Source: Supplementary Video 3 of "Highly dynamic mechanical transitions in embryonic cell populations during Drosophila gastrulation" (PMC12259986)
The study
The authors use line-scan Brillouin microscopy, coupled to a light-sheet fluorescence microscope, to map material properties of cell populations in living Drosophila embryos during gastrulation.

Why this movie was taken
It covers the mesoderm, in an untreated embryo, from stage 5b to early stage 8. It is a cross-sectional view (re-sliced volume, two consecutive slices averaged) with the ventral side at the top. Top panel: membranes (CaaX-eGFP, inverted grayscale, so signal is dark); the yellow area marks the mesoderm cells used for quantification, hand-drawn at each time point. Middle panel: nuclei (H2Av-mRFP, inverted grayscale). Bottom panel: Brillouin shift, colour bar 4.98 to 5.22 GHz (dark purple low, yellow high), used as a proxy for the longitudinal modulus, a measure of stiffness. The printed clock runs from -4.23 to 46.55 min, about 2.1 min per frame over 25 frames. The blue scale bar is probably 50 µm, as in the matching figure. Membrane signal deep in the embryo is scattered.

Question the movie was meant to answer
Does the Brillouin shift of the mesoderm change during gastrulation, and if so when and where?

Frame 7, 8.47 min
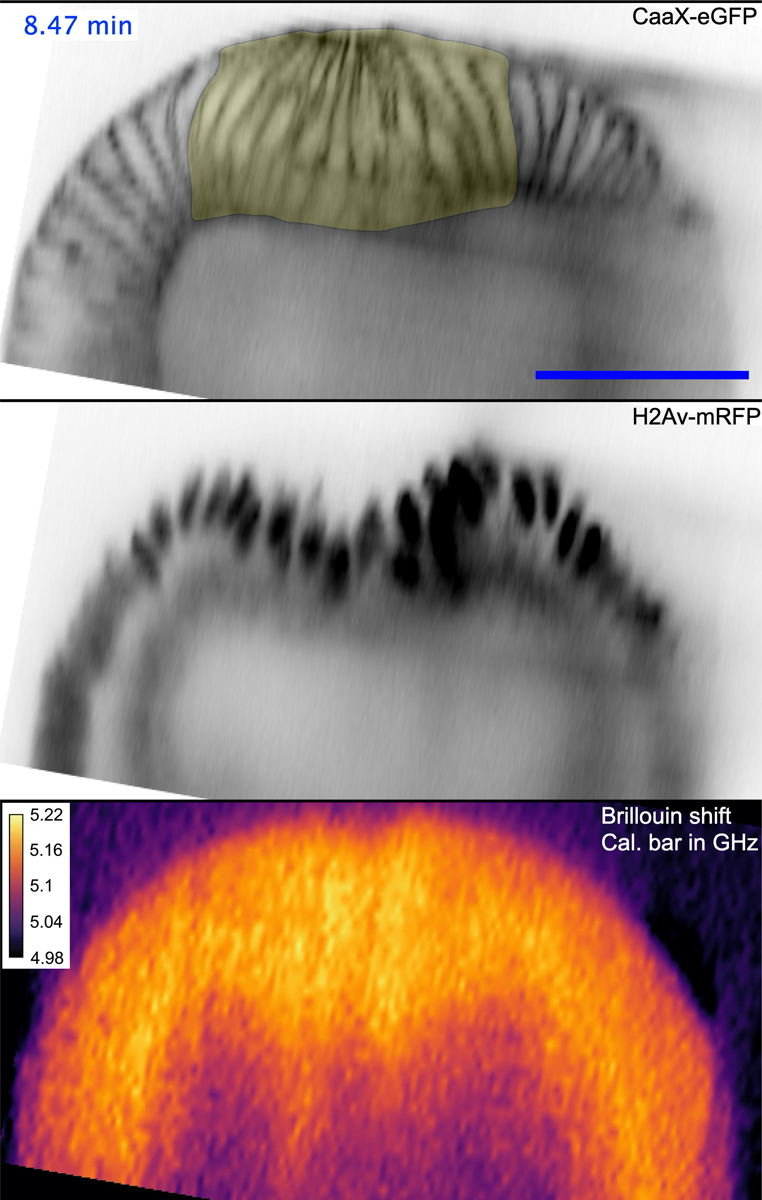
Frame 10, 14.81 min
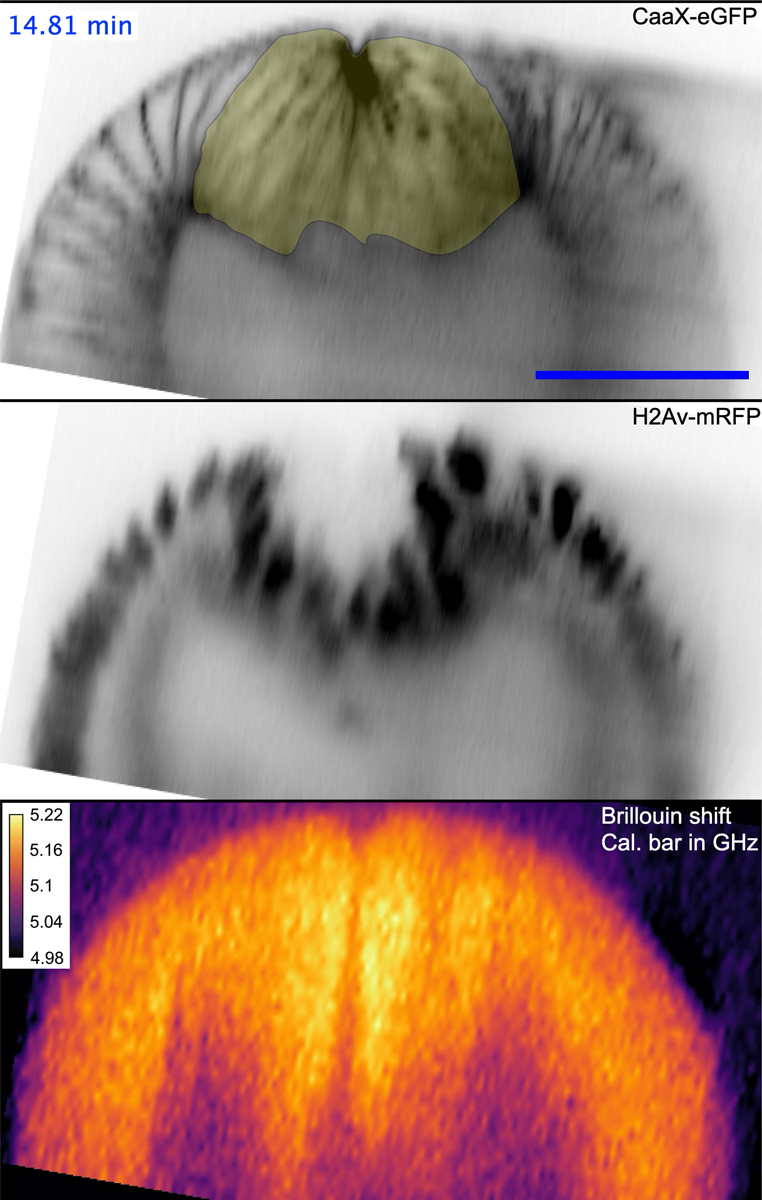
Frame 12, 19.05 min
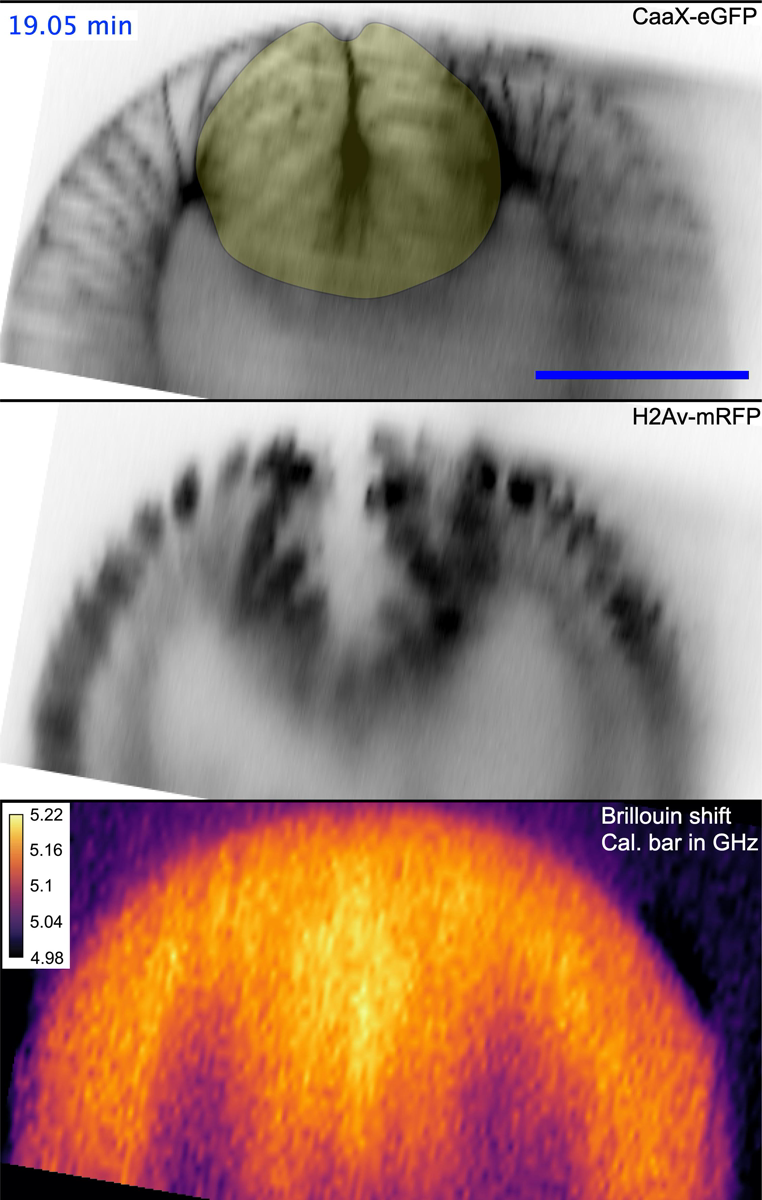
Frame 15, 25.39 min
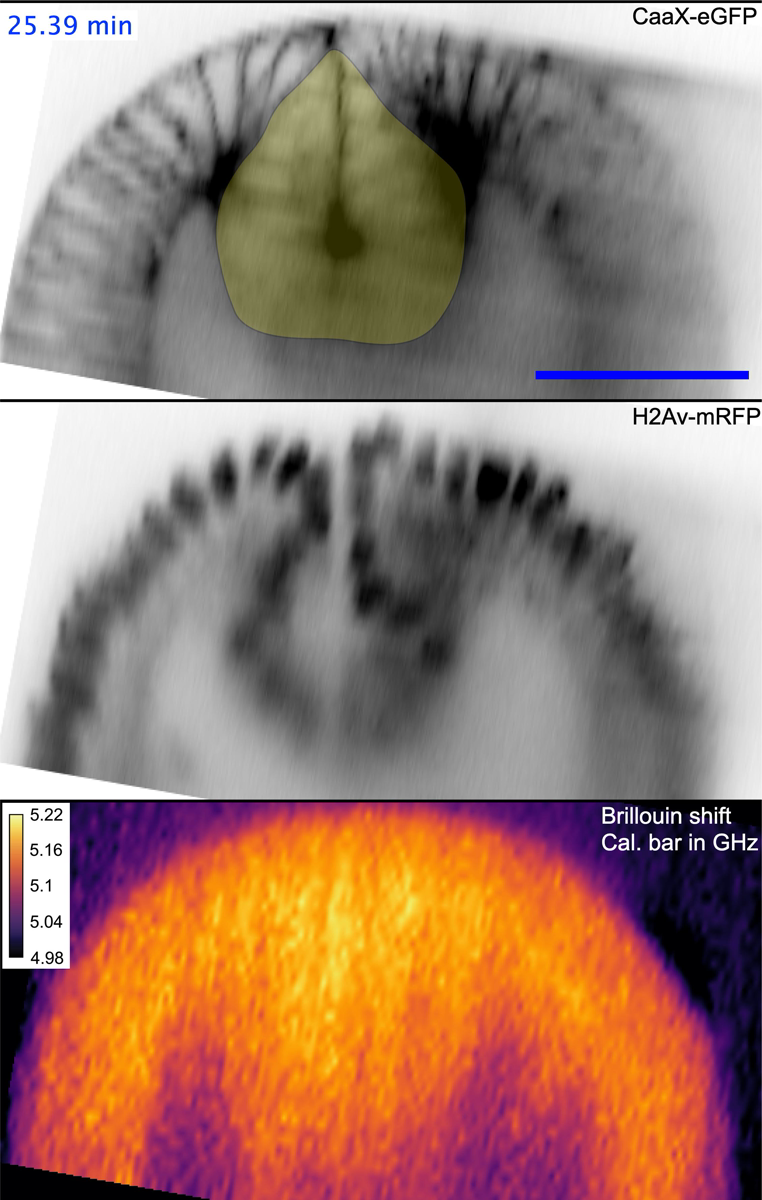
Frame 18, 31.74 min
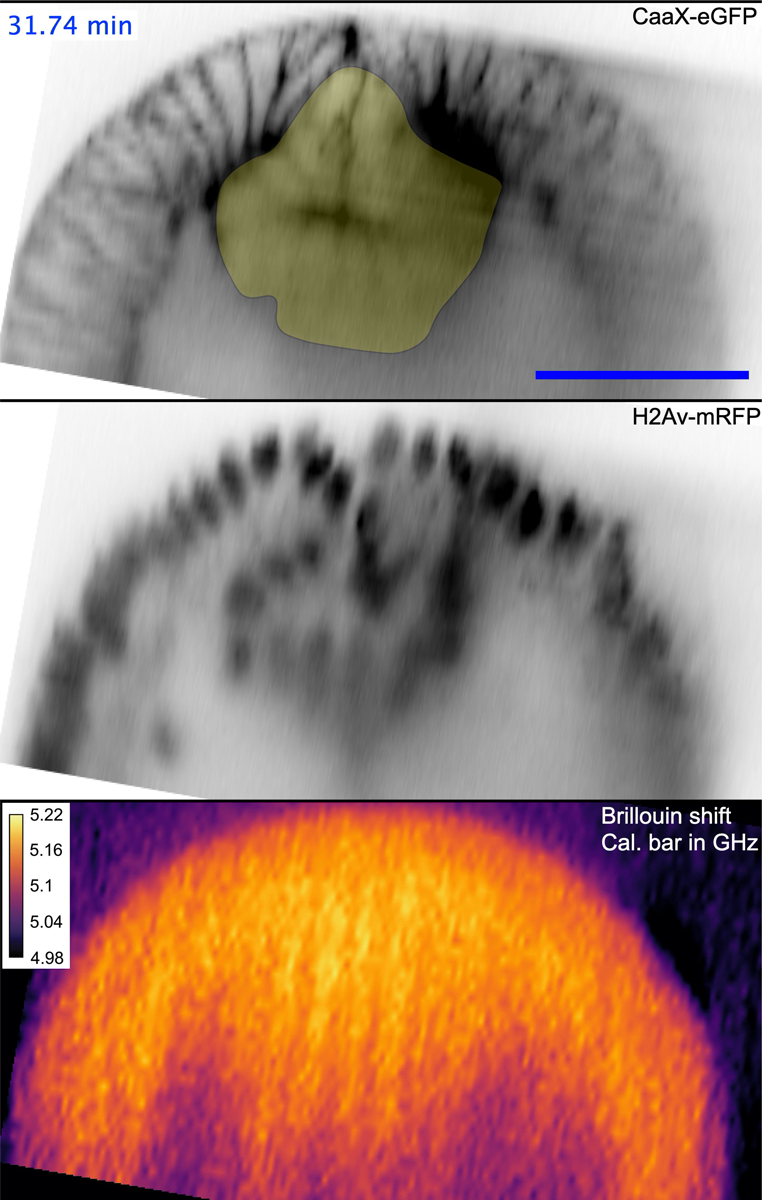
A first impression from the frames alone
Stiffening switches off while the apices are still clustered and the nucleus-free zone still exists. Seen: from 19.05 to 27.51 min the CaaX-eGFP apical cluster stays compact and the H2Av-mRFP nuclei still surround a cleared centre, yet the shift falls and its maximum stays near the neck and upper seam. Inference: neither the constricted geometry nor nuclear exclusion is enough to maintain a high shift, so an active and reversible state (cytoskeletal organisation or load) probably ends before the shape does. Loss of signal or contrast with depth is the main alternative, because the fall is greatest deep in the bulb.

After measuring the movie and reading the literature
Folded-in fly tissue softens as its cells shorten
Once the future muscle layer of the fly embryo has folded inside, its Brillouin shift (a stiffness proxy) falls within about 8 minutes; depth alone does not explain this, but the cells appear to shorten at the same time, so stiffness is not shown to switch off before shape does, and the source paper already plots the fall.

The tests that would decide this claim could not be run: side-view Brillouin, and microtubule imaging between 16 and 28 min. SV11 stops at 15 min. One control also came out against a simple reading: in the Colcemid embryo, which does not invaginate, fixed rows still lose 24-34 MHz late in the movie.

During gastrulation ventral fly cells constrict, elongate and fold inward, and their Brillouin shift rises. The first reader saw it fall again while constricted apices are still clustered around a nucleus-free centre, and proposed that an active state ends before the shape does.

The fall is real. Around the cluster it is 5.193 to 5.169 GHz from frame 12 to 16. Because the bulb sinks, I compared frames 15-16 with 11-12 at fixed rows: the midline fell 8 to 18 MHz, while flanks stayed within 6 MHz. Medium and deep-bulb noise were stable. Depth alone is therefore unlikely, but an optical contribution remains. Fixed-row falls occur in 5 of 5 normally folding embryos. The stronger fall at depth occurs in only 3 of 5; in SV7 the deepest midline rows do not fall at all, while a deep flank does.

The shape half of the claim is only partly right. The maximum does not stay near the neck; it moves there. In the one embryo measured, the cluster widens from 8 to 13 um, the nuclear gap loses contrast, and height shrinks from 41 to 26 um. Shift follows height over six frames (r = 0.99), but also depth (r = -0.95), and frames 11, 18 and 19 do not fit, partly through weak tracking. So stiffness and shape are not separated. Cell shortening is a good correlate; microtubule disorganisation is an inference from the authors' elongation model. Rotation away from the probing axis is disfavoured because the bulb floor falls more than its sides, though yolk mixing blurs this.

The paper already reports the decline, with its minimum before cells round, plots it in five embryos in Fig. 1c, and in controls in Supplementary Fig. 3b, where Colcemid lines plateau in a tissue-following region. My Colcemid rows disagree, probably because the tissue moves. SV7 outlines a sub-apical space partly empty of high-shift pixels at 23-25 min. The earlier method paper also describes a transient rise. What remains new is a fixed-row check and the note that clustering and nuclear exclusion may not be sufficient. That is modest.

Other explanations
1. Depth, scattering or yolk mixing. For: larger fall at depth in 3 of 5 embryos; r = -0.95 with depth; membrane signal scatters. Against as sole cause: fixed-row fall with flat flanks, unchanged noise. Overlying tissue does change. Sole cause 0.15; contributor 0.5.
2. Cells rotate away from the probing axis but stay stiff. For: the shift is directional and the probing axis is parallel to the cell axis in early folding. Against: tissue below the cluster falls 5.189 to 5.151 GHz, more than tissue beside it, 5.177 to 5.163, though the floor should stay aligned (inference); depth and yolk mixing confound this. 0.2 as main cause.
3. An active switch in load or cytoskeleton before any shape change (first reader). For: a cluster is still visible through frame 16. Against: height already falls from frame 12 to 13 on. No load or cytoskeleton was measured. 0.15.
4. Tissue replacement at fixed rows: a contributor, and the likeliest reading of the Colcemid fixed-row fall. Against as sole cause: the cluster-following disc also falls.
5. Start of EMT, the paper's label: compatible with the best explanation.
6. Display or bleaching: medium constant. Unlikely.

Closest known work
PMC12259986 (source, opened) is nearest: same fall and timing in five embryos. Left over: a fixed-row comparison in this movie and the note that a cluster and nuclear gap are still visible. PMC10172129 (opened by passages): transient 10-20 MHz rise until invagination is completed, n = 3; same transience, no tube-stage anatomy in those passages. PMC3325263 (not opened; search opening): apical constriction plus apical-basal shortening needed for the furrow; no Brillouin. PMC8896829 (not opened): contractility dispensable after a transitional state; no material property. PMC6276876 (not opened): basal myosin loss permits shape change. PMC7414627 (not opened): mechanical anisotropy of cornea by Brillouin, bears on rival 2.

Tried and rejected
The first cluster detector jumped to the neck in several frames; its values were discarded for a depth-limited search, weak in frames 11 and 18-20. Fixed-row bands do not depend on tracking but can mix tissues; upper 'yolk' bands (rows 180-220) may include mesoderm edge, so I cite rows 300-340. The idea that Colcemid would serve as a clean negative control in fixed rows failed. The idea that the deep-first pattern is general failed in SV7 and SV8. SV4 has no membrane or nuclear marker, SV8 and SV10 no nuclear marker, so cluster-plus-gap could not be tested there.

